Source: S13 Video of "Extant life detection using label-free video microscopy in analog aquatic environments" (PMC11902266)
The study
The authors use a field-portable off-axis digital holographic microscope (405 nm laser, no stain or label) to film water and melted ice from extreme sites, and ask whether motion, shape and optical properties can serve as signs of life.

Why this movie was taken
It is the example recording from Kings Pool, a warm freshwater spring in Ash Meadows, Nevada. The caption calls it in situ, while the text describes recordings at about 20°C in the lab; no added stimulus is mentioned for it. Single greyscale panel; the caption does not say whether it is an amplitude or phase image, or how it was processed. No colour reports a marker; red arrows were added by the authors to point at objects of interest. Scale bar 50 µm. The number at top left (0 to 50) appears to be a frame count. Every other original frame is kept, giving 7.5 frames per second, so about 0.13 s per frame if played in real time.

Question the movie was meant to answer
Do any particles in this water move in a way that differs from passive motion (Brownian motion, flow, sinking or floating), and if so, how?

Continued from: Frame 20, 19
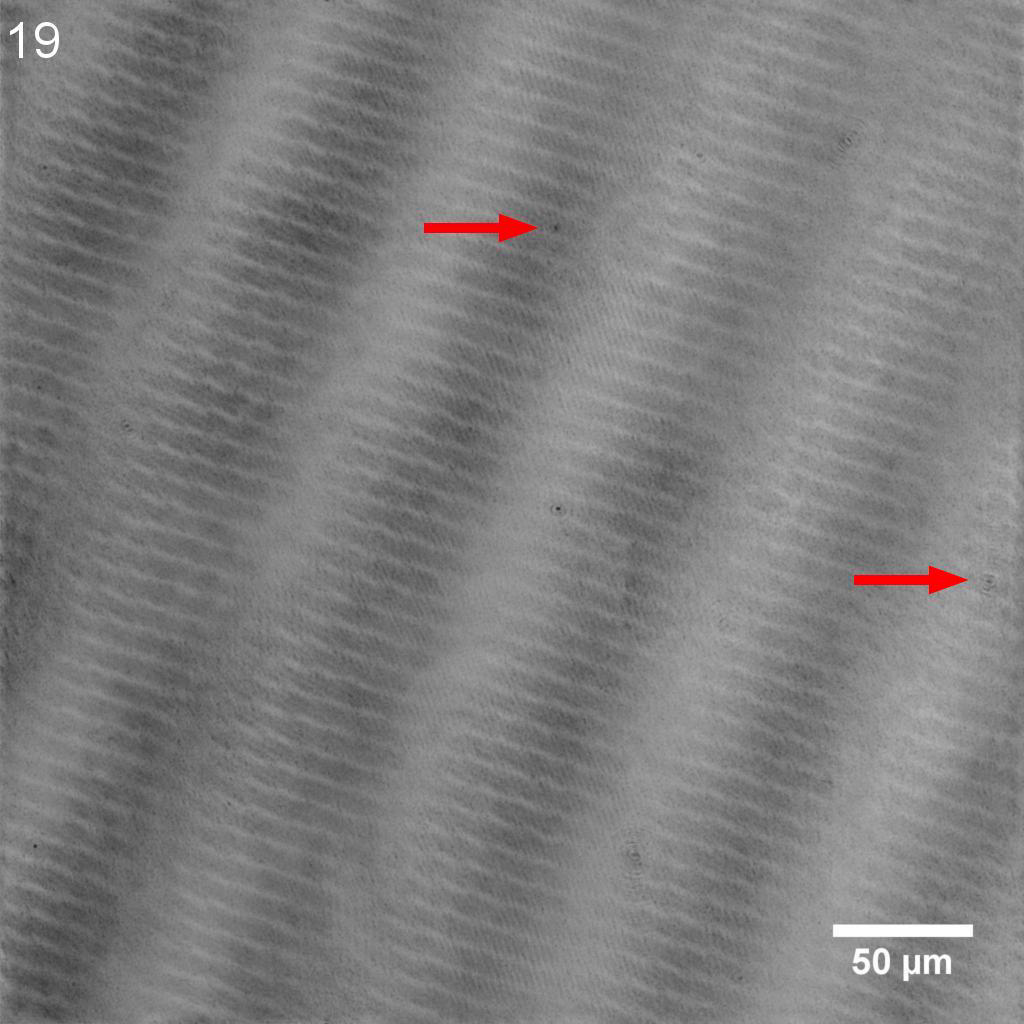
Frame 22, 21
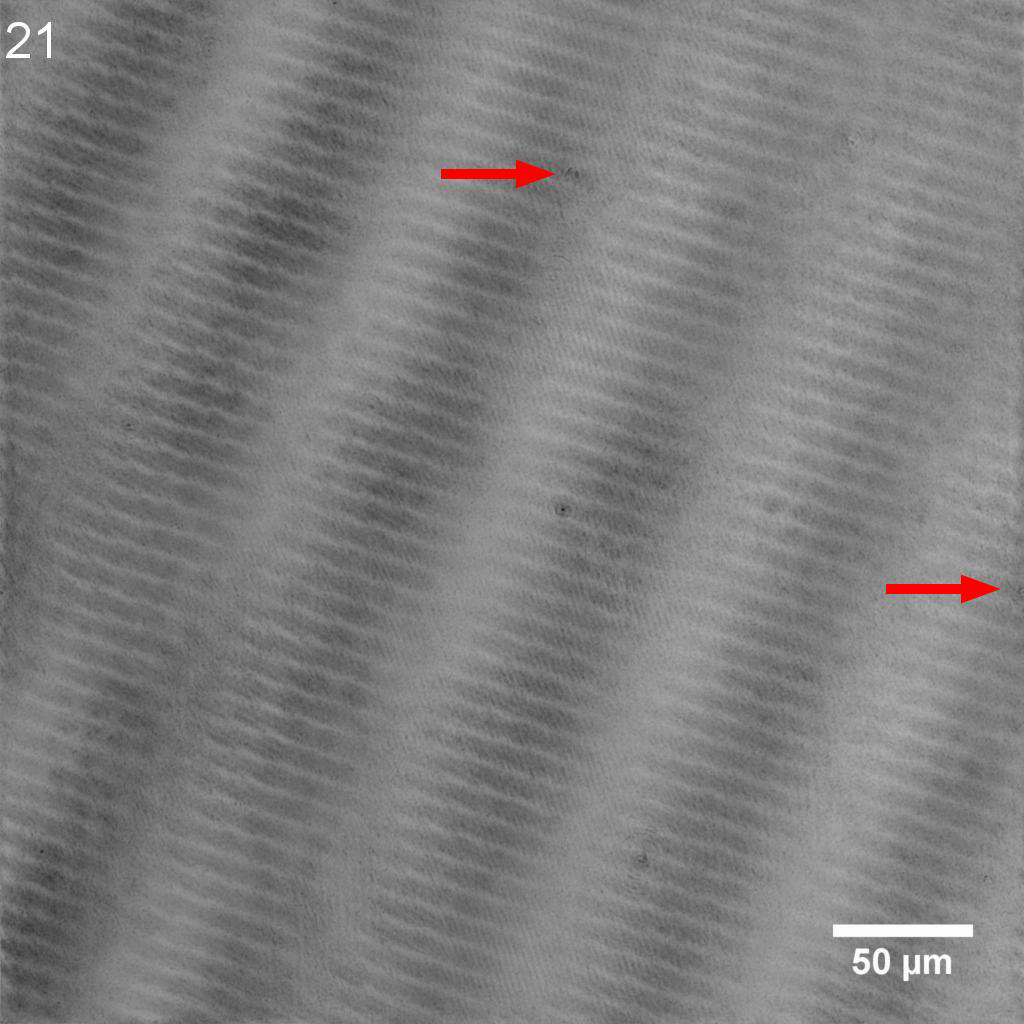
The first cell is still swimming on its long run, but its projected speed falls by about a third. It covers about 20 µm in two steps (averaging roughly 75 µm/s if played in real time, against 105 before), with little further bending. As it slows, its image changes from a compact dark point to faint rings and then a striped spot, so it may simply be tilting out of the imaging plane. A tilt near 45° at unchanged thrust would be enough, but a weaker motor or beat would look the same, so constant thrust is no longer assured. Other particles drift only about 1 to 4 µm, largely across its path.

The second swimmer nearly reverses: after its inward step at clock 19 it travels about 12 µm straight back to the field edge within one frame. This return runs roughly with the drift but several times faster, so it is consistent with self-propulsion. A turn near 180° at speed is what a flagellar motor switching direction would produce, as in run-reverse swimmers elsewhere (PMC8478464), although a tight turn between frames would look the same. The cell then sits faintly at the edge, where its arrow barely moves, so a stop cannot be distinguished from leaving the field.

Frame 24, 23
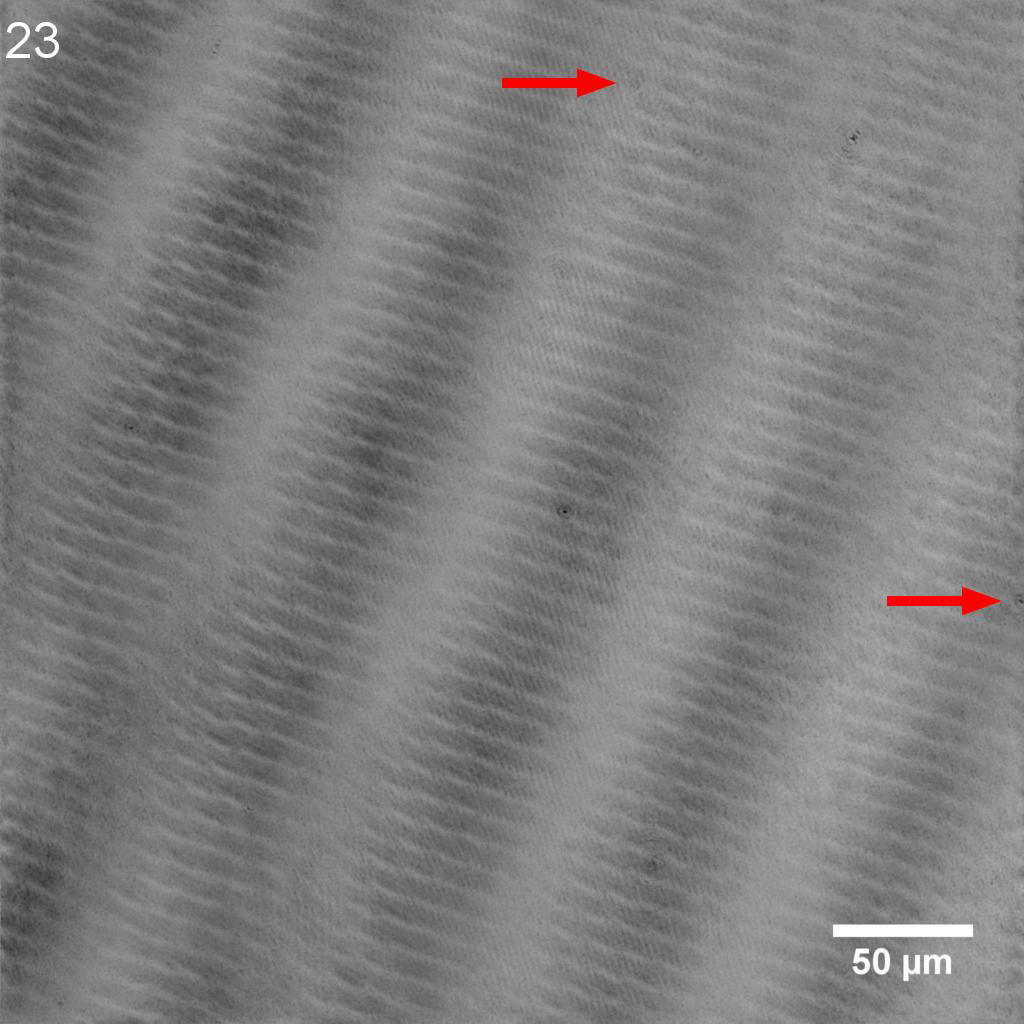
The first cell has sped up again, so the slowing at clock 21 was temporary. It covers about 40 µm in two steps (averaging roughly 150 µm/s if played in real time), while most trackable particles shift only about 1 µm and one about 5 µm. Either its flagellar drive strengthened or its path levelled into the imaging plane. A tilt remains possible, but my 45° estimate assumed a true speed near 105 µm/s, which now looks too low. The cell is very faint at clock 23, so its last position leans on the arrow. An almost stationary particle now looks striped too, supporting diffraction rather than body shape as the source of the stripes.

The second swimmer has neither stopped nor left the field: it appears to move about 5 µm inward, then about 7 µm outward on a different heading. This suggests another reorientation, by flagellar switching or a changed beat, although its faint starting point and the field edge make the inward step uncertain.

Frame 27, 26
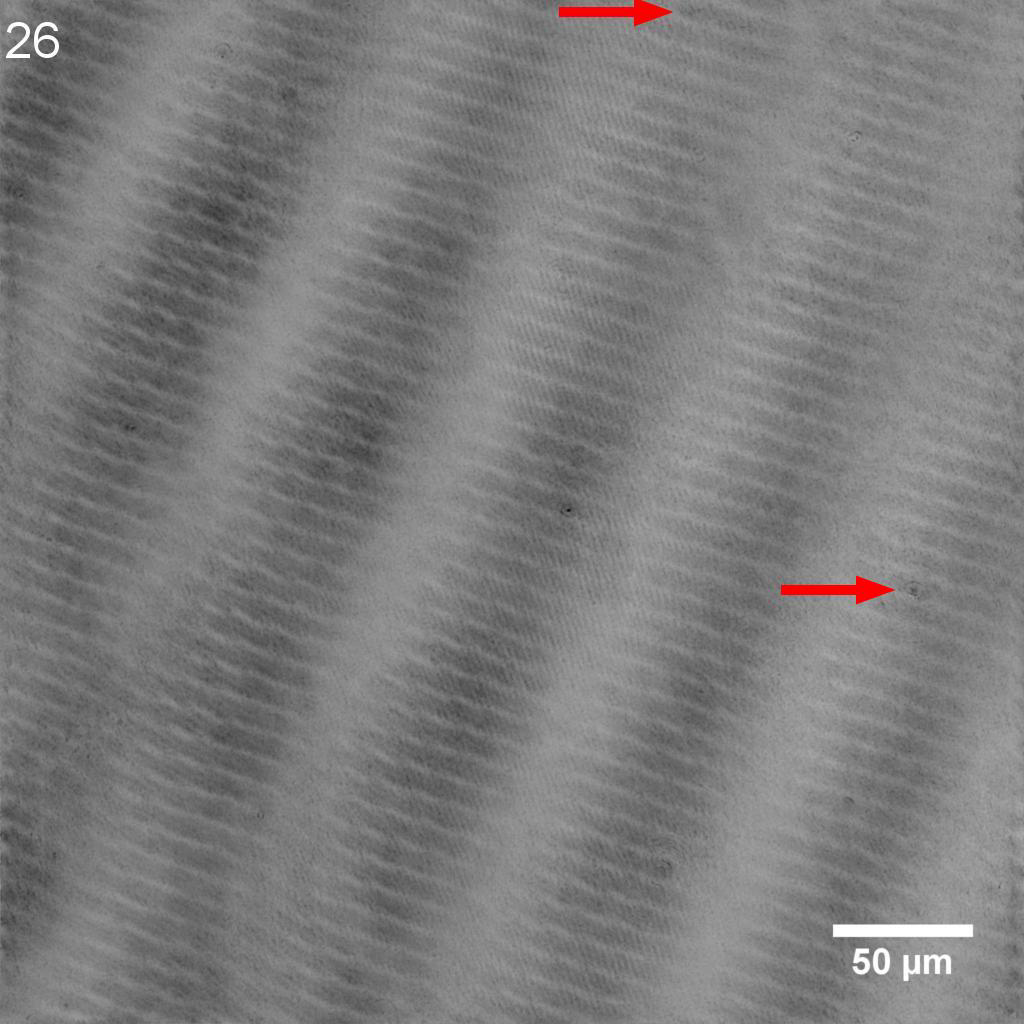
The second swimmer has turned back into the field and begun its first sustained run. It covers about 13, 12 and 12 µm per frame (roughly 95 µm/s if played in real time) on a nearly straight course. Its dark neighbours shift only about 1 to 4 µm, nearly the opposite way, so the cell is driving itself against the drift. This makes self-propulsion far more secure than its earlier short steps did. Even speed implies nearly constant thrust after the turn, although the change from outward to inward travel could be a flagellar reversal or a tight turn. The cell grows more ringed as it runs, perhaps because its depth changes slightly.

The first cell appears to run on to the field edge, about 22 then 13 µm, after which its arrow shifts about 4 µm back. With the cell barely detectable there, a turn cannot be distinguished from its departure. The two swimmers' similar cruising speeds could mean the same kind of microbe, but that is a guess.

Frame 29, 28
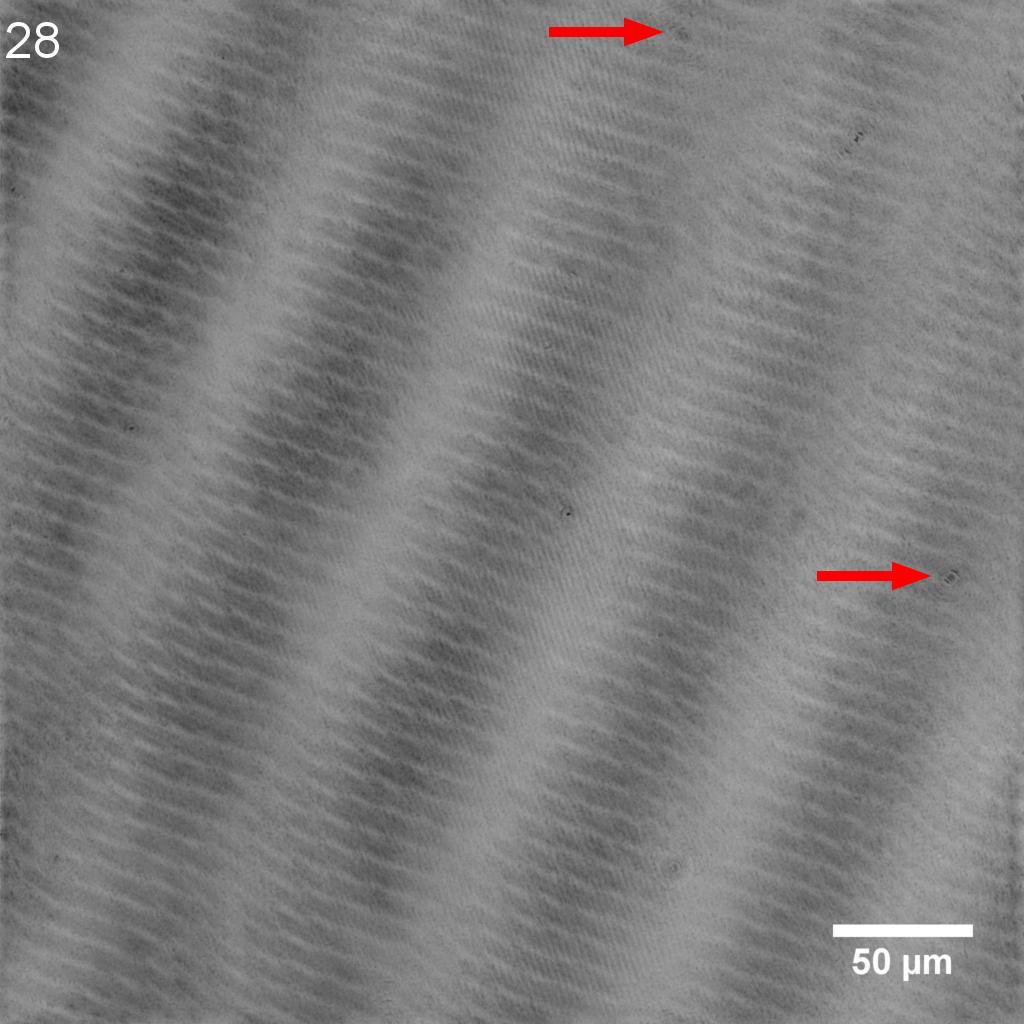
The second swimmer abruptly reverses, ending its inward run, and then turns again. It travels about 16 to 17 µm back toward the field edge, almost exactly opposite to its previous heading (roughly 125 µm/s if played in real time), then covers only 7 to 8 µm on a heading turned by more than a right angle. Full speed in the opposite direction one frame later means that thrust reversed within about 0.13 s, as when a polar flagellar motor switches direction in other aquatic bacteria (PMC8478464); some flagellates can also reverse their beat (PMC7616082). The second turn within the sampling interval would shorten that displacement, so the cell need not have reduced its thrust.

The first cell has turned back rather than left, which settles the question I left open at clock 26. Its arrow moves inward about 4 µm in each step, and the cell reappears as a faint ringed spot just inside the edge. At roughly 30 µm/s it is far slower than on its outward run, through weaker thrust or a path tilted in depth; its identity across the faint stretch rests on the arrow.

Most other trackable particles shift about 1 µm over the whole interval, so drift explains neither movement. Both swimmers thus alternate runs with turns, though their identity remains unresolved.

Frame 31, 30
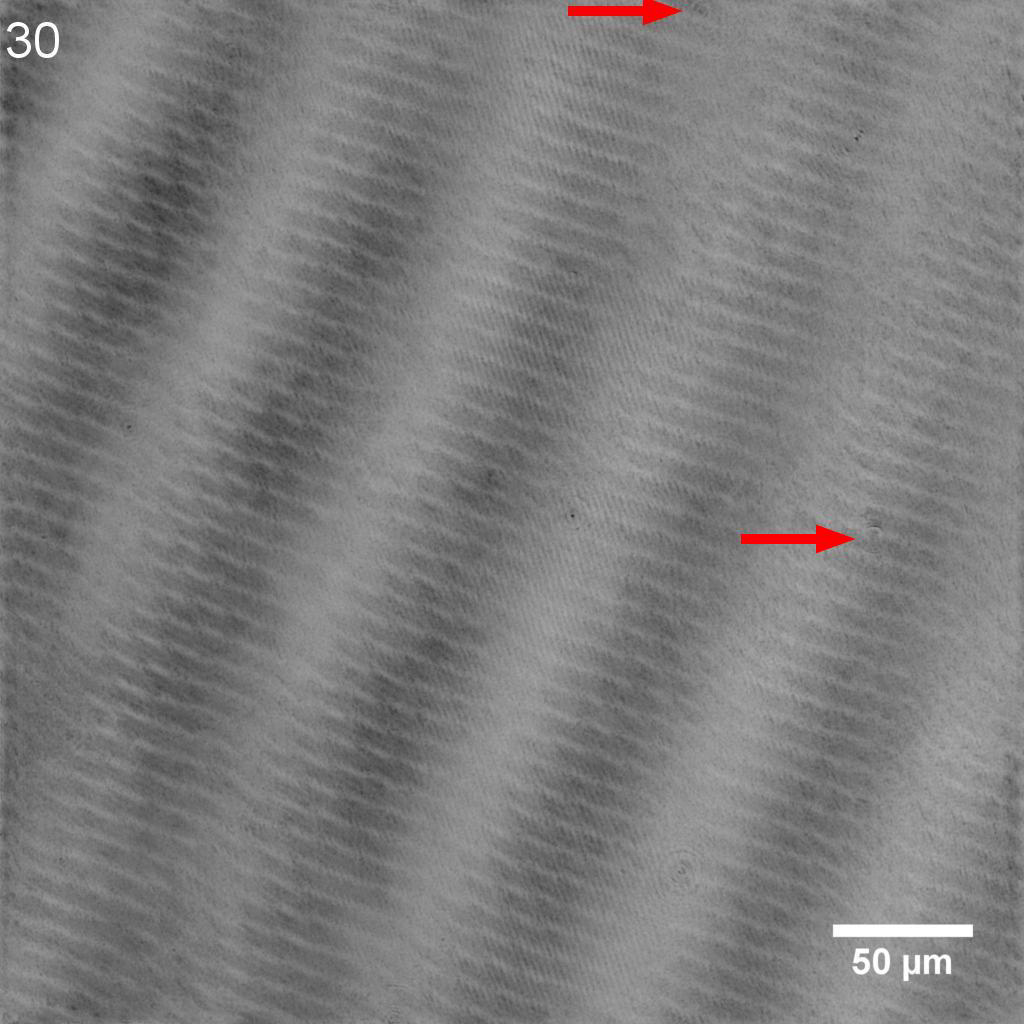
The second swimmer has launched a fast run after its turn, so its short step at clock 28 did not mark a lasting loss of thrust. It covers about 14 then 18 µm (roughly 100 and 135 µm/s if played in real time), while other trackable particles shift at most about 3 to 4 µm and the central one drifts nearly the opposite way. Its flagellar drive is therefore still strong. The cell passes from a ringed to a compact dark image and then to a pale ring, which fits movement through depth.

The first cell appears to continue inward for about 11 µm, then nearly reverse and travel about 20 µm back to the edge. This is provisional, because the cell is barely detectable midway and the path leans on the arrow. If real, its slow inward movement was brief and its motor can still deliver high speed. Many aquatic bacteria reverse by switching flagellar rotation, but a flagellate's sharp turn could look the same at this sampling.

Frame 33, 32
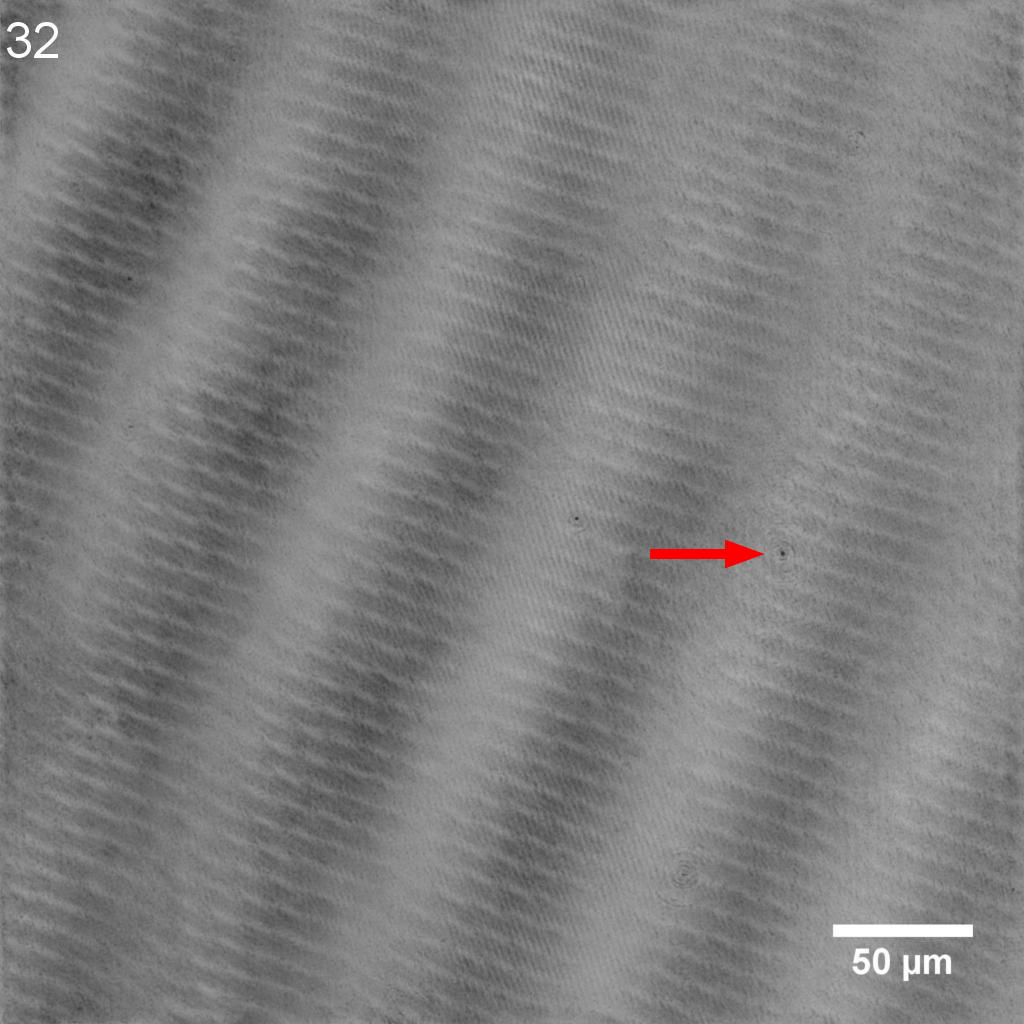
The second swimmer is sustaining its fast run: it covers about 16 then 18 µm, or roughly 120 to 130 µm/s if played in real time, while its course bends by about 20°. The central particle and other trackable neighbours shift only about 1 to 2 µm over the whole interval, and the central one moves nearly opposite to the cell, so drift cannot supply this speed. Four consecutive fast steps imply steady flagellar thrust. The gentle bend could come from rotational diffusion, uneven thrust or a helical path, and needs no motor switch. The cell sharpens from a pale ring to a dark ringed point without slowing, so its changing image probably reflects depth rather than thrust.

The first cell is no longer marked or detectable. After its fast outward step at clock 30 it has probably swum out of the field, though a dive out of focus would look the same; its disappearance does not show that its motor stopped.

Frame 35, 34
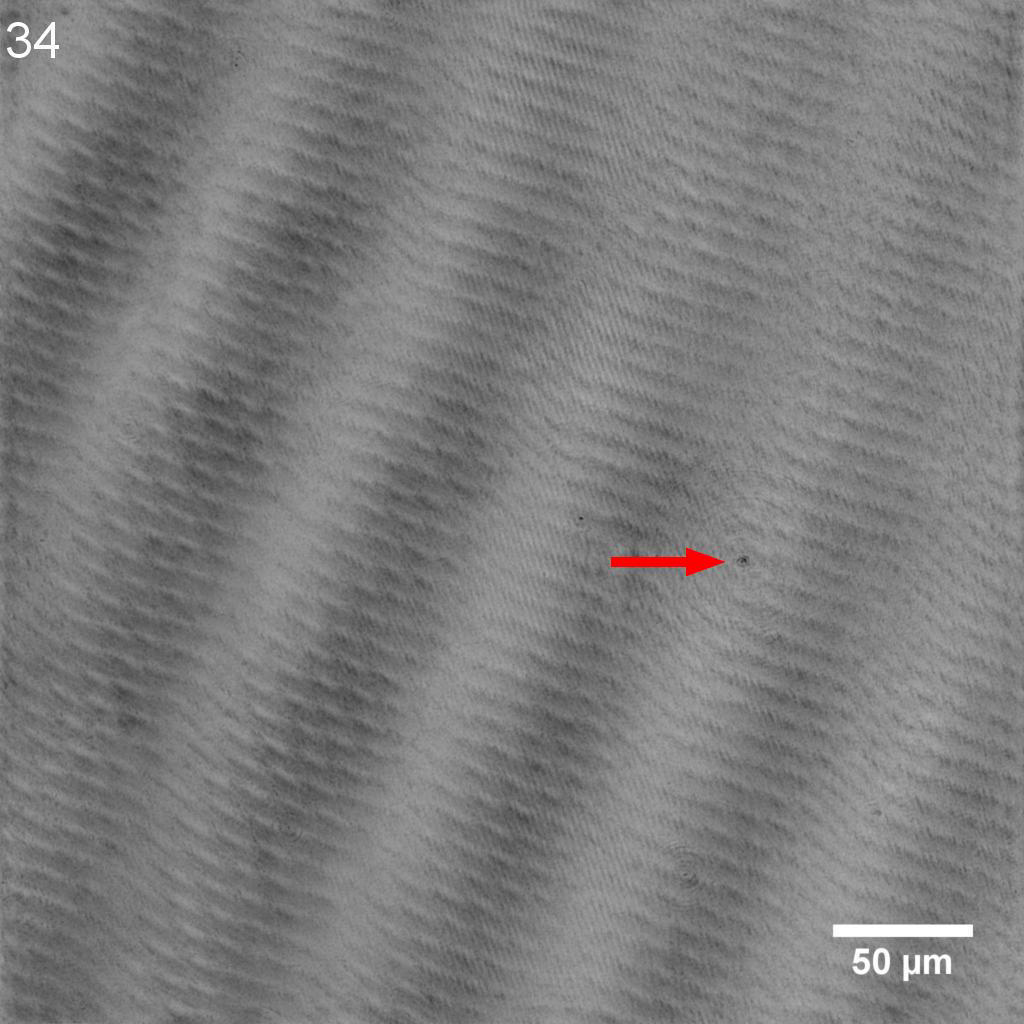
The second swimmer has slowed sharply, ending the fast run. It travels about 14 µm in two steps, averaging roughly 50 µm/s if played in real time, against 120 to 130 µm/s before. It remains on nearly the same heading and closes the gap to the central particle from about 75 to 60 µm. The arrow suggests steps of about 10 then 5 µm, but the cell is too faint at clock 33 to confirm that split.

The central particle drifts only about 2 µm, nearly the opposite way, so the cell is still propelling itself. Without inertia to coast on, it must have weakened its flagellar drive, tilted its path steeply in depth, or briefly veered between samples. Its passage from ringed point to near invisibility to a compact dark spot fits a depth excursion, though earlier image changes came without slowing. The small apparent bend does not demonstrate a turn. The first cell has not reappeared.

